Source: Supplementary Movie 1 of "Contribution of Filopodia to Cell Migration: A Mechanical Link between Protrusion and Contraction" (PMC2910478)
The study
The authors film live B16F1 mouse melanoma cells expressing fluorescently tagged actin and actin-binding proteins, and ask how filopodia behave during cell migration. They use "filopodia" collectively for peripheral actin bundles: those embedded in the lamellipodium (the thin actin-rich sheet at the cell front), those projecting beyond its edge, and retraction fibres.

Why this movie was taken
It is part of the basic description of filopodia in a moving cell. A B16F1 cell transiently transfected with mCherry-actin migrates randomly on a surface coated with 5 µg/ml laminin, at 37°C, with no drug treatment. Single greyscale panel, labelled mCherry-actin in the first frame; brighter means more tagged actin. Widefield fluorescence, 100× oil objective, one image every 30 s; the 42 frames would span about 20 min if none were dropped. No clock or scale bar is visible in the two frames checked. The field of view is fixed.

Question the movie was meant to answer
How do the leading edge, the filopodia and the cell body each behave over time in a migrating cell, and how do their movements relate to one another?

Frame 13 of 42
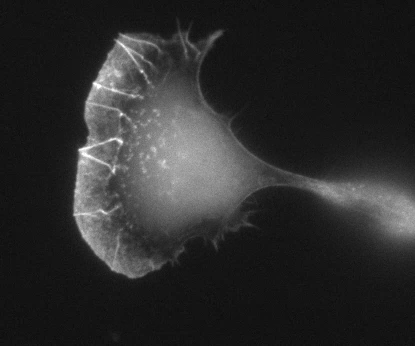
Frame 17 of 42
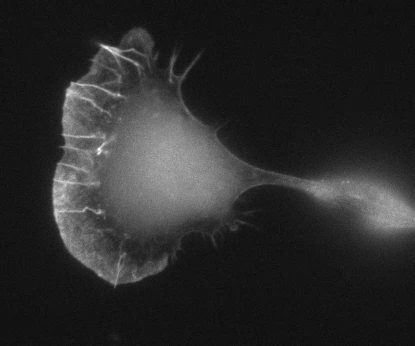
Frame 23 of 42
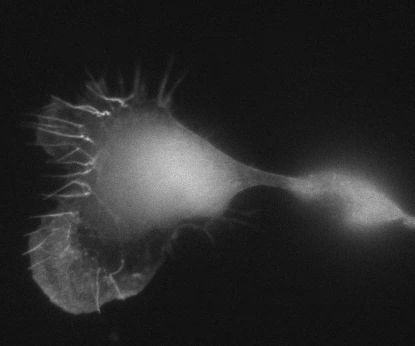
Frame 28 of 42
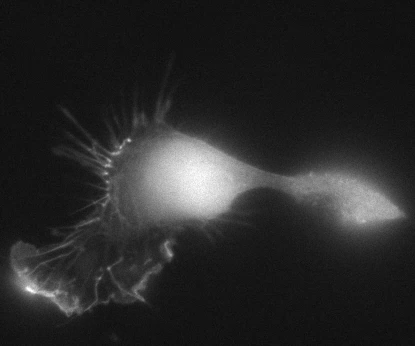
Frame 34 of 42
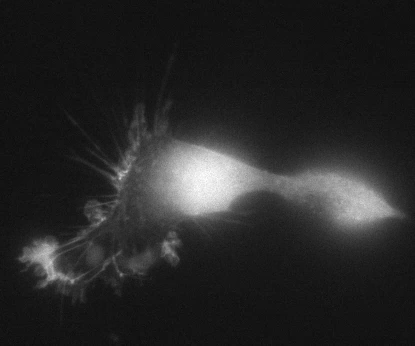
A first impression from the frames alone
A fan of filopodial bundles turns from radial to tangential and ends as a bright cord on the body margin. Seen: bundles converge at their outer tips (15-17), then lie almost parallel to the edge and join a neighbouring flank spike in a Y (18-22). They then kink and shorten against the body margin (23-27), leaving a bright hooked segment there (28-31). This is a more continuous route from embedded filopodium to cortical actin than the mid-front bundles that buckled. Known: in other cells filopodial bundles can be recruited into contractile arrays. Inference: a similar conversion may occur here as the sheet withdraws. Passive crumpling without incorporation is also possible, and 30 s sampling with missing frames limits filament identity.

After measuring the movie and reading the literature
Edge bundles collapse into a brief margin cord
In one crawling cell, a fan of actin bundles at a corner of the withdrawing front came to lie along the edge, crumpled, lost most of its brightness and joined its neighbours in a short cord on the cell body that broke up within minutes.

Whether the bundles are truly converted into cortical actin cannot be tested here: the movie has one channel, no marked actin and a frame every 30 s. The complete sequence was seen in one fan of one cell and in none of five other movies opened.

What is seen is solid. When this melanoma cell stops advancing, bundles at the upper corner of its front zip together at their outer tips (frames 11-17), come to lie along the edge and form a Y (18-22), crumple (23-27) and leave a hooked bright segment on the body margin (28-31). The fan-to-margin angle falls from 43-50 degrees to 4-8 degrees, rises again to 22-29 in frames 24-26 and ends at 9-14. The share due to the fan turning and to the edge folding in depends on the starting frame and is unresolved.

Three measurements qualify the idea of conversion. The fan's local signal falls 5.5-fold, or 6.6-7.4-fold with other settings, between frames 19 and 30, while whole-frame signal falls 8%. The cord is composite: the stub joins the remains of the next bundle pair at frames 27-29. It is also brief, breaking up from frame 32 and replaced by dots and ruffles by 38-40. Against reading the dimming as loss of actin, image sharpness halves between frames 20 and 30. In favour of some incorporation, the bright trunk is continuous from frame to frame.

I favour gathering and shortening of bundles in a withdrawing sheet, with brief retention of their bases, at about 50%. Recruitment by myosin II is a strong rival at about 35%, and the two may occur together. In f8, bundles appear by eye to collapse on to a myosin-rich margin, but this was not measured. In f7 and f10 retracting bundles become fingers or stay radial. Sampled frames of f2 and f3 show no comparable retraction.

The paper shows this movie in Figure 2, with speeds and a description of retraction but no comment on the fan. In another cell, Figure 6 shows lateral filopodia fusing, taking on myosin II and becoming arcs. Elsewhere, weakly attached filopodia are known to bend, fuse and be recycled, and a review reports reuse of filopodial actin in bundles parallel to the edge in B16 cells; the original of that report could not be opened. What is left as new is small: one retraction-phase example ending in a short-lived, composite cord.

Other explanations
1. Myosin II-driven recruitment into a marginal or arc-like bundle (about 35%). For: reported in the paper's other cells (Fig. 6; text), which it links to narrow transition zones and irregular fronts; f8 looks compatible. Against: the cord is short-lived and dims, and is not seen entering the body. Untested: no myosin channel. May coexist with the first account. 
2. Cord mainly newly assembled cortical or ruffle actin (about 8%). For: ruffles arise at this site from frames 29-32. Against: continuous bright trunk to cord, no rise in local signal; but 30 s sampling cannot rule out turnover within the trunk. 
3. Appearance produced mainly by focus or projection as the body rounds up (about 7%). For: sharpness halves, frames 20-30. Against: kinks and joining seen with thin fibres still resolved.

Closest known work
Nearest opened: PMC2910478 (source), same cell line; lateral filopodia fuse and become arcs in an advancing cell with myosin imaged. Left as new: only a retraction-phase case in which the joined stubs make a brief cord that breaks up. 
PMC4167701 (opened by keyword): weakly attached filopodia bend, move along the edge, fuse and are often recycled into the lamellum; same steps, other cells, no such cord in the passages read. 
PMC3718327 (review, opened): reports that Nemethova 2008 showed filopodial actin reused in bundles perpendicular or parallel to the edge in fish fibroblasts and B16 cells. 
PMC2290848 (Nemethova 2008; attempted, not available): could contain this very event; unchecked. 
PMC3646481 (attempted, not available). 
PMC7296148 (abstract only): lateral drift and collision of bundles.

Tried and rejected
Withdrawn: that the edge rather than the fan does most of the turning (depends on start frame). Corrected on recheck: fold losses, whole-frame loss (8%, not 11%) and speck movement (4-5 px, not 3). Single-setting margin angle replaced by 18 settings. Net accumulation of actin in the cord: not supported, local signal falls. Drift, saturation and repeated frames: too small to matter. Bleaching alone: unlikely, though only loosely bounded. Flank spikes as a focus reference: unusable because they thin and move. Clear repeat in f7 or f10: not found. Seven literature searches gave no description of this exact event, which does not prove absence.

